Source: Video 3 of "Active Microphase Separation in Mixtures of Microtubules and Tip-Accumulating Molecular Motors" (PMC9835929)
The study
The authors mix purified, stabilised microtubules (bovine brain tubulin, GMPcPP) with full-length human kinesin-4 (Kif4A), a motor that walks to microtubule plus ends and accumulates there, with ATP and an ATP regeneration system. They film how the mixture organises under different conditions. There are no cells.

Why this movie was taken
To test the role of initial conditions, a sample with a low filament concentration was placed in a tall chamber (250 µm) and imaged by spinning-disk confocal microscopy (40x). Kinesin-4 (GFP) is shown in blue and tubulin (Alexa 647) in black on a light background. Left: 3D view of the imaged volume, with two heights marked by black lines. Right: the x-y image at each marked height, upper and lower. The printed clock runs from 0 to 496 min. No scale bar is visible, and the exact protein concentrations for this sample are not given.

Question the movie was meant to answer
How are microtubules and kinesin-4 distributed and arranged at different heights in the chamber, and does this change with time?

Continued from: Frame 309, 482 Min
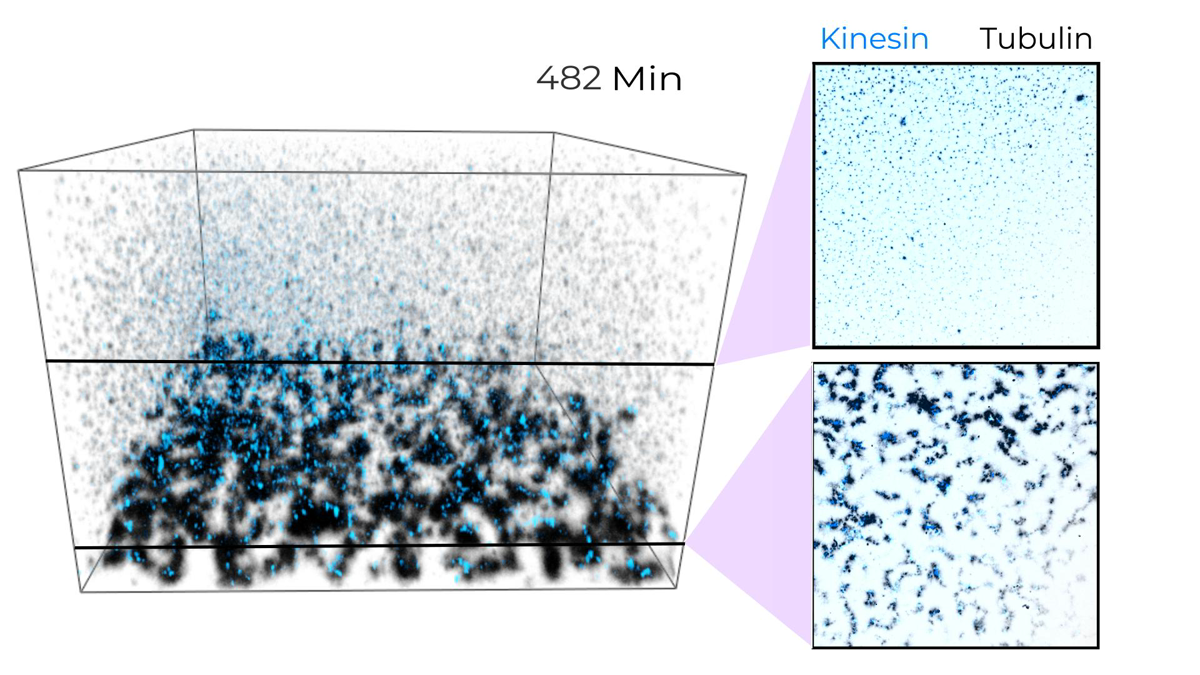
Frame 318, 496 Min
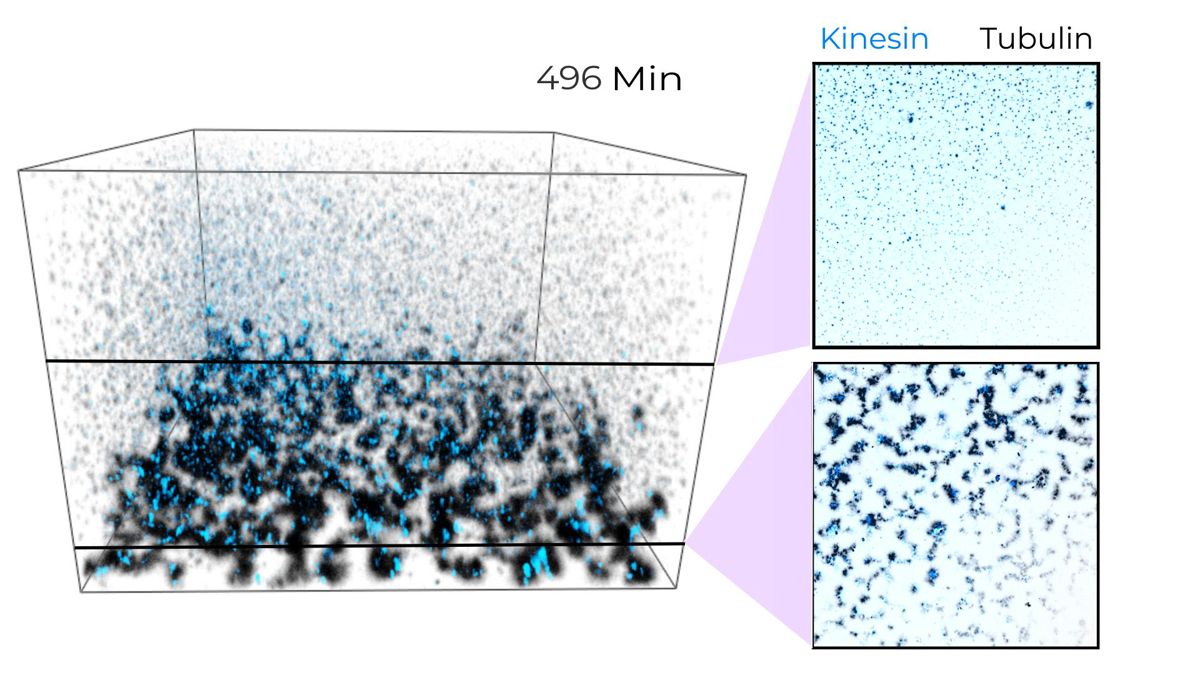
The system ends divided by height, with a floor-side layer of linked asters still remodelling beneath fluid that holds mostly fine specks. Between 482 and 496 min the layer's upper boundary stays nearly level. The upper plane keeps its specks, now steady at about 1,000, and a compact body that barely moves, so neither new condensation nor settling is now conspicuous.

Within the layer, asters separate and rejoin within minutes. The front edge's upright masses give way to rounder bodies and broader, laterally joined ones, and kinesin-bright patches appear in new places there by 496 min. In the lower plane, some clusters on the crowded side form short branched chains and thin strands wind through the sparser, dimmer side, but as many links are lost as gained and long chains do not return. Kinesin-4 probably keeps bridging and pulling neighbouring asters, using the regenerated ATP, though strands drifting through the plane would look similar. Links are extensive but gaps remain, so connection throughout the layer is unproven.

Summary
Kinesin-4 walks to the plus ends of stabilised microtubules and accumulates there. It probably holds those ends together as asters, because many assemblies have a kinesin core within a tubulin halo; polarity is not resolved. At 0 min only dispersed clumps and specks are present. Assemblies multiply through the fluid by 20–25 min, become aster-like by 81 min, and coarsen into fewer, lobed bodies between 111 and 131 min. Since GMPcPP filaments barely elongate, this growth must come mainly from capture and fusion. From about 150 min the upper plane loses bodies while the lower stays crowded, and by 211 min asters in the lower plane link into chains, which thicken and branch by 281 min. The volume clears from the top downward, reaching mid-view by about 300 min, and by 350 min the dense mass is a floor-side layer. As the large assemblies leave, a second population of tiny specks multiplies in the upper fluid, from about 65 in the upper plane at 131 min to about 1,000 at 496 min. The layer keeps remodelling to the end, with its chains shorter after about 400 min than at 350 min.

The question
The movie answers this clearly for distribution and partly for arrangement. Early on, assemblies occupy many heights, fewer near the bottom, and both planes hold separate asters (131 min). By 211 min the heights differ: compact bodies and short rows above, longer chains below. At 281 min the lower plane has branched strands with kinesin along their middles while the top thins. At 496 min the upper plane holds almost only fine specks, and the lower plane many linked clusters within a dense layer. Dilute asters thus form in suspension, then settle and link where crowded. No single aster could be firmly tracked down, but clearing that starts at the top, a falling layer boundary and a filling lower plane together make settling the best explanation. Gaps in the lower plane leave layer-wide connection unproven.

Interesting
1. Joined asters grow longer rather than rounder, and kinesin usually runs unbroken along the middle of a composite with tubulin on both sides (165–281 min). Tip-bound motors may merge cores into a line because the filaments jutting from the sides hinder other contacts. Another movie of this study also shows merged asters with elongated or lumpy kinesin cores. The shape is fairly certain, though the kinesin signal saturates and could hide gaps; the cause is a guess. Polarity-marked microtubules and higher-resolution imaging would test it.

2. The specks of the late upper fluid are new: few are present at 131 min, and their number rises about fifteen-fold while each keeps a similar brightness, so changed display contrast is unlikely to explain them. They carry both proteins but do not visibly grow. They could be late-condensing filaments no longer swept up by asters, fragments shed by them, or ageing protein aggregates. The rise is certain, the origin is not. Adding fresh motor or ATP to sampled fluid, and ageing chambers without motor or without ATP, would separate these.

3. The layer keeps reshuffling after its supply stops. In the lower plane, chains shorten by roughly a third between 350 and 416 min, with nearly constant covered area, and do not recover by 496 min. Motors may keep pulling on a weakly connected layer until links part, but strands drifting through a thin plane could mimic this. Confidence is low. Following the whole layer in 3D before and after ATP depletion would help, and inverting the chamber would test settling.

